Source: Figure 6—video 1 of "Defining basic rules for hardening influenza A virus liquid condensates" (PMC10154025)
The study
Influenza A virus ribonucleoproteins (viral RNA coated with nucleoprotein, NP) gather in the cytosol of infected cells in condensates called viral inclusions. The authors change temperature, component concentration or the interactions between ribonucleoproteins (with the NP-binding drug nucleozin) and test how the physical properties of the inclusions respond.

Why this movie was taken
It is the control (DMSO, the drug vehicle) for a comparison with nucleozin. Human lung A549 cells were infected with PR8 virus and transfected at the same time with GFP-NP, then imaged live from about 12 h after infection. The video caption names GFP-NP as the marker (part of the figure legend says mCherry-NP); it stands in for viral ribonucleoproteins. There is a single panel in pseudo-colour, apparently dark blue for low signal to yellow-white for high. The white box marks a region chosen by the authors. Stated rate 1 s per frame; the printed clock runs from 00:01:38 to 00:02:00. Scale bar 10 µm.

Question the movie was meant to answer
How do individual inclusions behave over time in vehicle-treated cells, in position, shape, size and number, especially inside the box?

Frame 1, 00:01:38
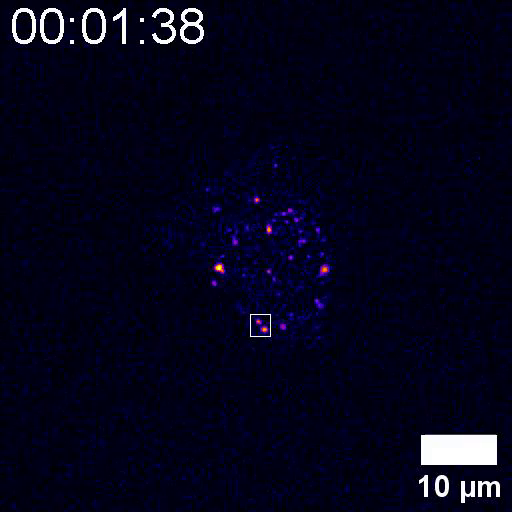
The system is an A549 lung cell late in influenza A infection, handling newly made viral genomes. From other work, each of the eight RNA segments is wrapped in NP with a polymerase to form a ribonucleoprotein, leaves the nucleus and binds Rab11a-carrying membranes. These complexes concentrate near endoplasmic reticulum exit sites as liquid-like inclusions without a surrounding membrane, where segments probably meet and assemble into complete genome sets. Weak, reversible contacts should let inclusions fuse, divide and exchange material; nucleozin, which bridges NP molecules, is expected to stiffen them. This vehicle-treated cell sets the baseline for that comparison.

At this moment the cell has sorted its GFP-NP into many separate inclusions spread over roughly 17 by 27 µm. A few strong ones, about 1 µm or less across, coexist with many faint small ones, so ribonucleoproteins are unevenly shared among them. Most bright inclusions are compact, and one near the cell's side looks lobed, perhaps two in contact. The boxed pair sits just over 1 µm apart near the cell's lower periphery, still resolved as two bodies. One frame cannot show whether they are liquid, or whether they will meet; that needs their motion and shape over time.

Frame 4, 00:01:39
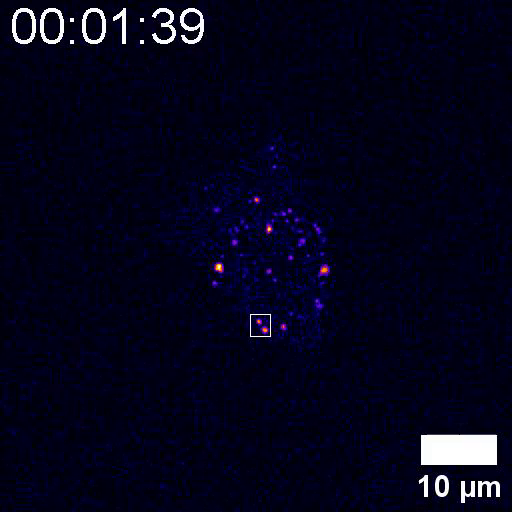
The larger inclusions stay put over this second, while the smaller ribonucleoprotein clusters are more changeable. The strong inclusions on both flanks and in the upper cell keep their positions to within about 0.1 to 0.2 µm, as expected of micrometre-scale bodies in crowded cytoplasm, perhaps also held by the membranes they associate with. The boxed pair remains two separate inclusions, still about 1.3 to 1.4 µm apart. Being close is evidently not enough for fusion: their surfaces must touch, and no contact or bridge is visible yet.

The lobed inclusion at the cell's side now looks somewhat more compact. A liquid could round up this way under surface tension, but a slight tilt or focus change would look the same, so one step does not establish relaxation. Among the faint clusters, some dim and others appear, including one at the cell's upper end. Small, light clusters probably diffuse or ride Rab11a membranes through the focal plane, so this need not mean that inclusions form or dissolve.

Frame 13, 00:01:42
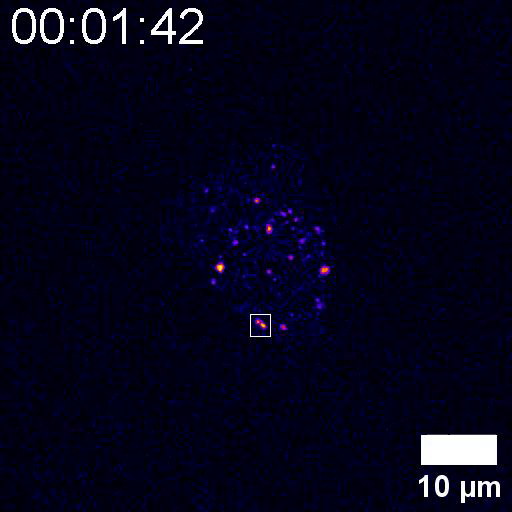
The boxed inclusions have now come together: one moved about 0.6 µm toward its partner, which barely shifted, and their GFP-NP signals join in a dumbbell. They stayed roughly 1.3 µm apart until 01:41, so nearly all the approach came within the last second, ending with their centres about 0.9 µm apart. The neighbouring inclusion hardly moved, which argues against drift of the whole cell. So abrupt a step is large for passive diffusion of such a body in crowded cytoplasm; a motor or moving Rab11a membrane probably pulled it, though this movie labels neither.

Two peaks remain, so the ribonucleoproteins have not pooled into one body. The bridge may be first contact, but optical blur could also join two surfaces still slightly apart. Fusion would require the neck to fill and the outline to round up.

The lobed flank inclusion still fluctuates in outline, so its earlier compaction is weak evidence for relaxation.

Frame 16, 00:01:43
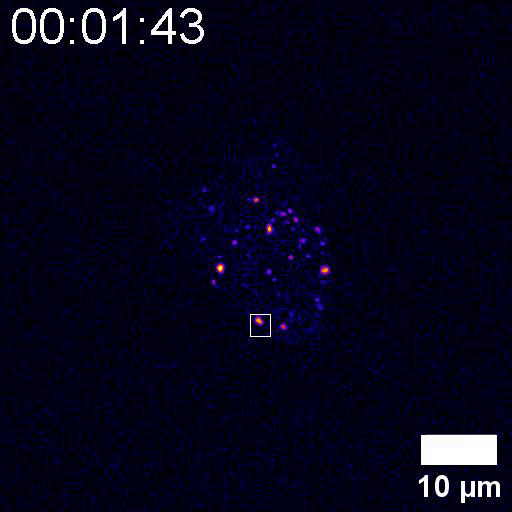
The boxed inclusions now look like one body: within a second of the dumbbell, the two GFP-NP peaks and their neck have given way to a single inclusion, still clearly oval (about 1.5 times longer than wide) along the line that joined the pair. Its total GFP-NP signal is about nine tenths of the two partners' combined signal, whereas the brighter partner alone held about two thirds, so loss of one partner from focus does not explain the change. This is what coalescing liquid drops begin to do: where they touch, weakly bound ribonucleoproteins can rearrange and flow into the neck, while surface tension shortens the outline. A stiff aggregate would be expected to keep its dumbbell shape far longer. The remaining oval means relaxation is not complete, and two bodies pressed together below the resolution limit would look similar.

The merged body lies at the former position of the less bright partner, and the pair's centre of signal has moved almost 1 µm since 01:41 while the neighbouring inclusion barely moved. Coalescence alone would leave the centre of mass in place, so an outside pull probably continued during merging, or the smaller partner is tethered. The flank inclusions hold their places.

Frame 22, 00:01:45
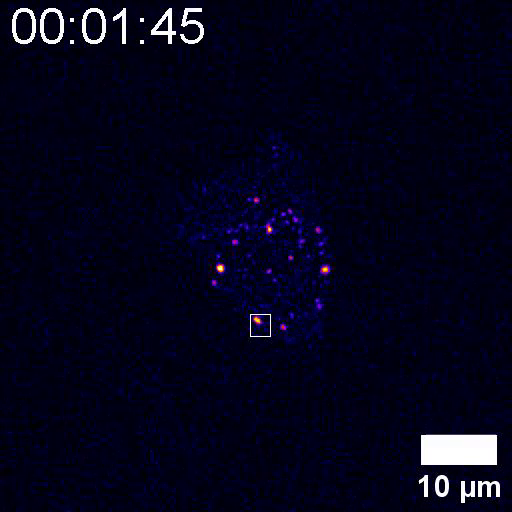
The boxed inclusion stays a single body for two more seconds, as expected if the two inclusions have joined, but rounding stalls. At 01:44 and 01:45 its GFP-NP signal remains about 1.6 times longer than wide along much the same axis as the earlier pair, with no gap between two peaks. The neck was therefore lost within a second, while the outline relaxes more slowly. Ribonucleoproteins may still be flowing together, or two inclusions may remain pressed together below the resolution limit. A pull from attached membranes could also keep a soft drop stretched; the body shifts by less than 0.3 µm, so the fast transport has largely ended.

The flank inclusion that began lobed is now nearly round. That would also suit a relaxing liquid, but its total signal has fallen somewhat, so part of it may have left focus. The other large inclusions hold position, the opposite flank inclusion brightening, while several faint clusters in the upper cell fade and others appear nearby. This again suggests that small ribonucleoprotein clusters are mobile, moving through the focal plane, around more stationary large inclusions.

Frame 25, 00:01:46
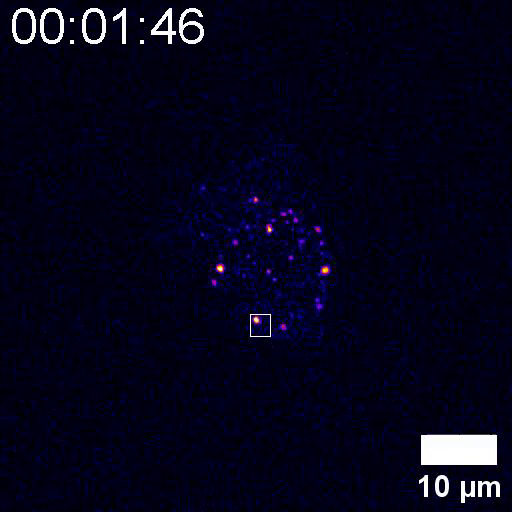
The boxed inclusion now rounds up: within this second the ratio of length to width of its GFP-NP signal drops from about 1.6 to 1.2, as close to round as isolated inclusions elsewhere in the cell, while its centre moves only about 0.1 µm. Surface tension would do this to a liquid drop, pulling ribonucleoproteins in from the ends. Its total signal is at least that of both partners together, so their material appears to be pooled; an elongated body tipping toward the viewing axis could still look rounder. The stronger peak is weaker evidence than the preserved total, because the far flank inclusion has also brightened by about a quarter since 01:43 without merging, probably through a focus change.

From the dumbbell at 01:42, rounding took about four seconds for a body near 1 µm, after a pause in the oval shape. This supports fluid, slowly relaxing contents, although one event that may also be pulled by membranes does not give a clean material constant.

The flank inclusions hold place, while the faint clusters at the cell's upper end have disappeared, probably leaving the focal plane.

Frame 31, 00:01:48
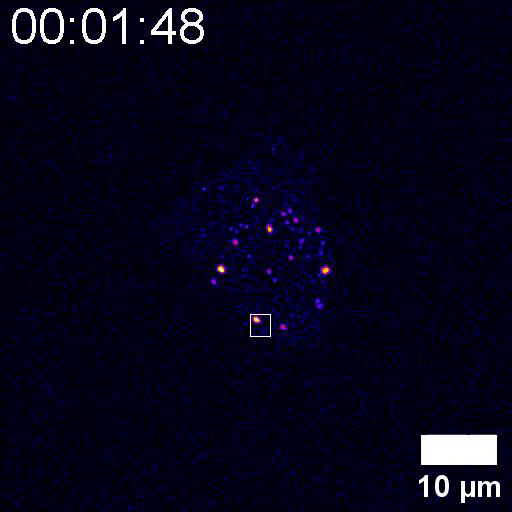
The joined inclusion holds together as one body, six seconds after the dumbbell. Its GFP-NP signal stays single-peaked and its total remains near that of both partners, while its centre moves no more than about 0.1 µm. No second peak or neck returns, so coalescence is increasingly likely, and a brief overlap of two passing inclusions less so. The outline is slightly oval, about 1.2 to 1.4 times longer than wide, but the unfused neighbour varies by as much from second to second. The shape is therefore near round within the precision of these images, and its small changes give no reliable sign of either slow relaxation or tugging by membranes.

The neighbouring inclusion, barely 4 µm away, stays separate, and the flank inclusions keep their places to within about 0.2 µm. Faint clusters in the upper cell continue to come and go, with no clear new fusion among them.

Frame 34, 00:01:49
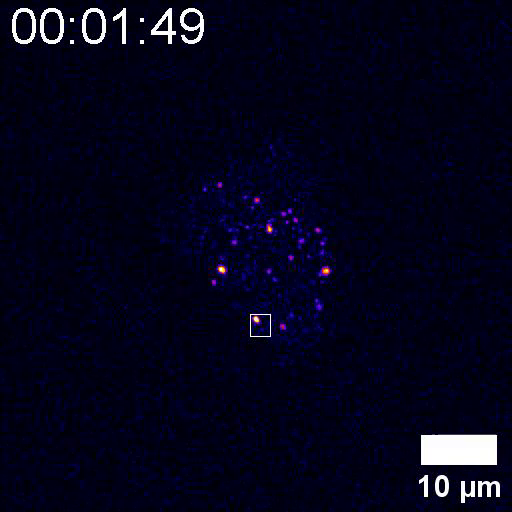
The joined inclusion remains one body seven seconds after contact, with a strong single GFP-NP core and a centre that moves no more than about 0.1 µm. It is still about 1.4 times longer than wide, no rounder than at 01:48, and the difference from a circle lies within what the unfused neighbour shows. The persistence of one body holding both partners' signal therefore supports fusion better than these small shape changes do.

In the upper cell, a ribonucleoprotein cluster that was barely visible a second earlier brightens more than threefold, about 2 µm from a faint one already there, while another cluster nearer the middle dims. Material probably moved into focus, since assembling a new inclusion within a second seems less likely and a weak signal already marked the place. The left flank inclusion is not fixed: it now lies about 0.4 µm inward of its starting place, while the right one has shifted about half as far. Large inclusions are thus slow but mobile, perhaps carried by attached membranes or local cytoplasmic flow.

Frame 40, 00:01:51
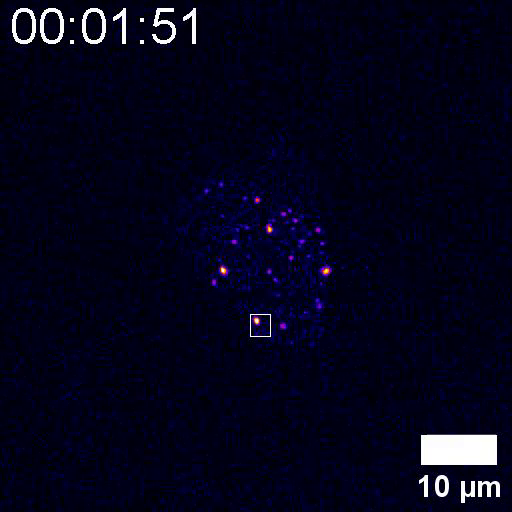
The joined inclusion has now stayed a single body for nine seconds after contact, so the ribonucleoproteins of the two partners most likely share one condensate. Its GFP-NP signal has no neck or second peak, its total stays near the partners' sum, and its centre shifts only about 0.2 µm. Two inclusions merely passing each other would have had time to separate, whereas the small shape changes remain near the resolution limit and say little about viscosity.

The left flank inclusion has crept about 0.6 µm inward since the start, most of it since 01:47, while the small cluster beside it has stayed put and the right flank inclusion has moved less than half as far. So uneven a motion is not drift of the whole cell. It is probably a local pull by attached membranes or local flow, neither of which is labelled.

In the upper cell, the cluster that brightened at 01:49 fades by 01:50, yet persists about 2 µm from its faint neighbour. Such rapid brightening and dimming fits movement through the focal plane better than assembly and dissolution of an inclusion.

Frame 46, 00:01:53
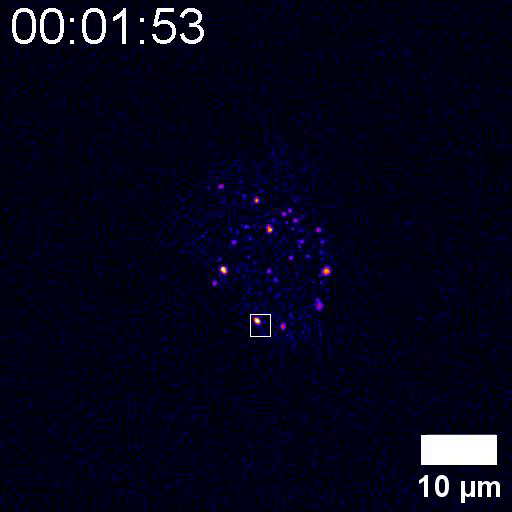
The joined inclusion now behaves as one lasting condensate: eleven seconds after contact its GFP-NP signal still has a single peak, and its centre moves only about 0.1 µm. It looks slightly oval along a diagonal, but the neighbour, which has met nothing, looks at least as elongated. Such shape changes therefore need not follow fusion and cannot be assigned to membrane pulling or slow relaxation.

At the cell's lower right edge, two weak ribonucleoprotein clusters have sat about 0.8 µm apart, touching or nearly so, since the start. From 01:52 the inner one brightens by more than half while the outer one does not, and its glow overlaps the outer cluster, which is left as a faint shoulder at 01:53. The pair looks like one elongated signal, but the outer cluster has kept its place rather than joined. Movement of the inner cluster into focus explains this more simply than a second coalescence; gain of ribonucleoproteins by that cluster is possible but not shown.

In the upper cell, one of the two separated clusters brightens as the other nearly fades. They never visibly meet, so independent movement through the focal plane is likelier than transfer of material between them.

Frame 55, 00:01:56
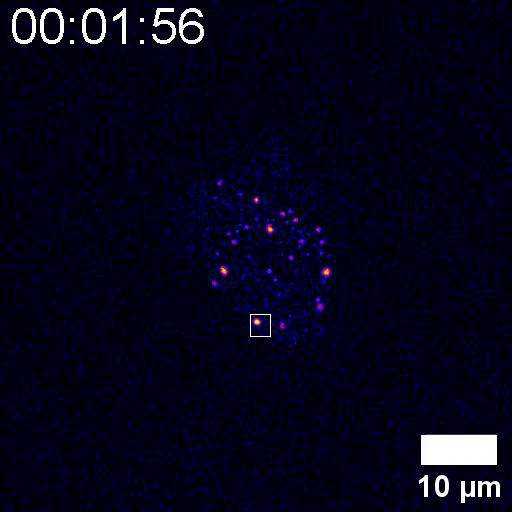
The joined inclusion is nearly round from 01:54 to 01:56, fourteen seconds after contact. Its GFP-NP signal is about 1.1 to 1.3 times as long as wide, and its centre moves less than about 0.2 µm. A single, lasting, nearly round condensate is what liquid-like fusion predicts. The unfused neighbour also becomes more compact at 01:54, so this small change in outline is not specific to fusion.

The pair at the lower right edge remains two clusters about 0.7 to 1 µm apart: the inner one stays brighter, while the outer one fades at 01:55 and returns at 01:56. Nothing here supports a second coalescence; the two more likely lie close together at slightly different depths.

The left flank inclusion has become narrower and dimmer than a few seconds ago, and is now oval rather than round. The joined inclusion does not dim to the same extent, so this is local. It could be tilting or moving out of focus as it creeps inward; loss of ribonucleoproteins cannot be excluded.

At the upper end, the faint companion cluster returns briefly at 01:54 and fades again without touching its partner, and a different faint cluster becomes visible at 01:56, about 2 µm from the partner and deeper in the cell.

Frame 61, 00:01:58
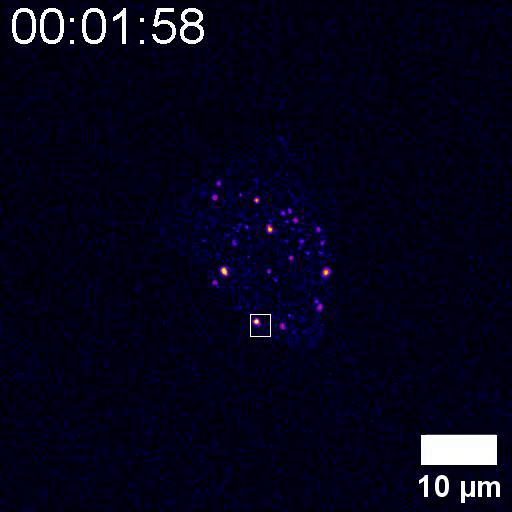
The joined inclusion remains a compact single condensate sixteen seconds after contact. Its GFP-NP signal stays nearly round with one strong core through 01:57 and 01:58, and its centre moves less than about 0.1 µm. Surface tension would maintain such a shape in a fused drop. The body looks slightly smaller and its total signal is somewhat lower than at 01:55, which a small focus shift would explain, so there is no sign of ribonucleoproteins packing more tightly.

The two weak clusters at the lower right edge remain distinct, still about 0.9 to 1 µm apart. Proximity, again, does not guarantee fusion. The left flank inclusion regains part of its signal, which favours a focus change over lasting loss of material, but it stays narrow and oval.

At the upper end, the cluster that became faintly visible at 01:56 brightens almost threefold at 01:58 without moving sideways, about 1.9 µm from the moderately bright one. It is not the earlier companion, which is still just visible at 01:57, about 1.4 µm away. A cluster that brightens in place within a second is probably held laterally and moving into the focal plane.

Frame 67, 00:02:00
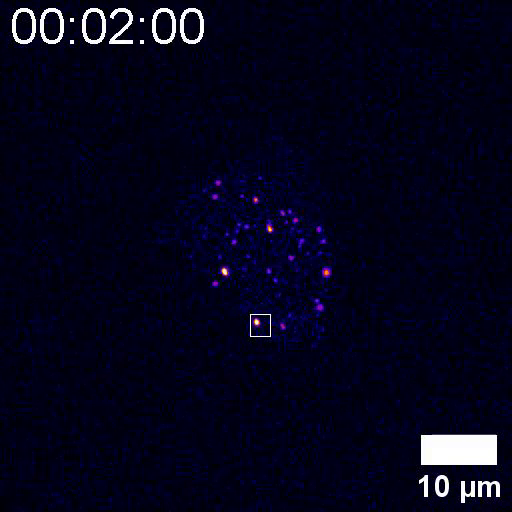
The joined inclusion ends the movie as a single condensate, eighteen seconds after contact. Its GFP-NP total is still close to that of the two partners together, its outline is near round within the scatter shown by unfused inclusions, and its centre shifts by less than 0.2 µm. Its ribonucleoproteins have therefore stayed together, as expected of a fused, liquid-like body; the small changes in shape add little.

The right flank inclusion dims almost in place, back to about its brightness at the start, while the left stays bright, so this is probably a local focus change rather than loss of ribonucleoproteins. The left one has by now crept about 0.9 µm inward and is narrower than at the start, whereas the right has moved about half as far. The two brighter upper clusters even out in brightness but keep their spacing of about 1.9 µm, supporting lateral confinement and movement through focus.

The pair at the lower right edge is still unfused. Over these 22 seconds, the vehicle-treated cell thus shows one convincing coalescence among many inclusions that mostly stay confined or creep slowly: fusion is possible, but encounters are rare. Whether nucleozin prevents it needs the treated cell.

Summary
Late in infection, A549 cells gather newly made viral ribonucleoproteins into cytosolic inclusions, where genome segments probably meet. From other work, these form near endoplasmic reticulum exit sites, exchange material, fuse and divide [PMC6456594]. In this vehicle-treated cell, GFP-NP marks a few strong inclusions among many faint ones. The boxed pair stayed about 1.3 to 1.4 µm apart until 01:41, formed a dumbbell at 01:42 and was one oval body at 01:43, about 1.6 times longer than wide. It kept that shape to 01:45, became nearly round at 01:46 and stayed single until 02:00. Surface tension pulling fluid contents together would explain this. Later small changes of outline were no larger than those of an unfused neighbour, so they do not show tugging or slow relaxation.

Most other inclusions kept their places, and faint clusters came and went, probably through the focal plane. The left flank inclusion crept inward by about 0.9 µm and went from lobed to round to narrow and oval, with some loss of signal. The two clusters at the lower right edge stayed separate.

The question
In this vehicle-treated cell, inclusions are mostly confined, compact and separate, but can coalesce. In the box, two inclusions became one within two seconds (01:41 to 01:43) and rounded about four seconds after the dumbbell. The joined body's total GFP-NP signal stayed at roughly 0.9 to 1.3 times the sum of the two partners, well above the brighter partner alone, so pooling explains the event better than one partner leaving focus. These are display-scaled values, so conservation is approximate. Elsewhere, about 18 to 23 clusters were countable at any time, with no trend, and I saw no other convincing fusion.

The movie answers clearly for the boxed pair's position and number, and partly for shape and size, which lie near the resolution limit. One event in one cell supports liquid-like behaviour but gives neither a fusion rate nor a viscosity. For comparison, in the nucleozin movie of the same study a boxed pair touched within the first few seconds yet stayed at least about 1.6 times longer than wide for over half a minute, and was stretched and lobed again at the end. That fits stiffened contents, again from one pair.

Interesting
1. The boxed partner jumped about 0.6 µm within a second after near stillness, and the pair's centre of signal moved almost 1 µm between 01:41 and 01:43, toward the smaller partner. Coalescence alone cannot move the centre of mass, so an outside force probably drove the encounter, unless the smaller partner was tethered. In other work nocodazole greatly reduces fusion [PMC6456594], and inclusions fuse and slide on the endoplasmic reticulum [PMC10695400]; neither structure is labelled here. Confidence is moderate, from one event. Faster volumetric imaging with labelled Rab11a, endoplasmic reticulum and microtubules would test this.

2. The left flank inclusion moved about 0.9 µm inward over 22 s in a fairly consistent direction, while the small cluster beside it barely moved and the right flank inclusion moved about 0.4 µm. It may be pulled by membranes or carried by local cytoplasmic flow. The motion is fairly certain, its cause is not. Tracking with labelled endoplasmic reticulum and inert particles would separate these.

3. Several small clusters in the upper cell stayed about 1 µm apart without merging, as did the lower-right pair. Membranes may hold them apart, or they may lie at different depths. Confidence is low. Three-dimensional super-resolution imaging or correlative electron microscopy could distinguish these.

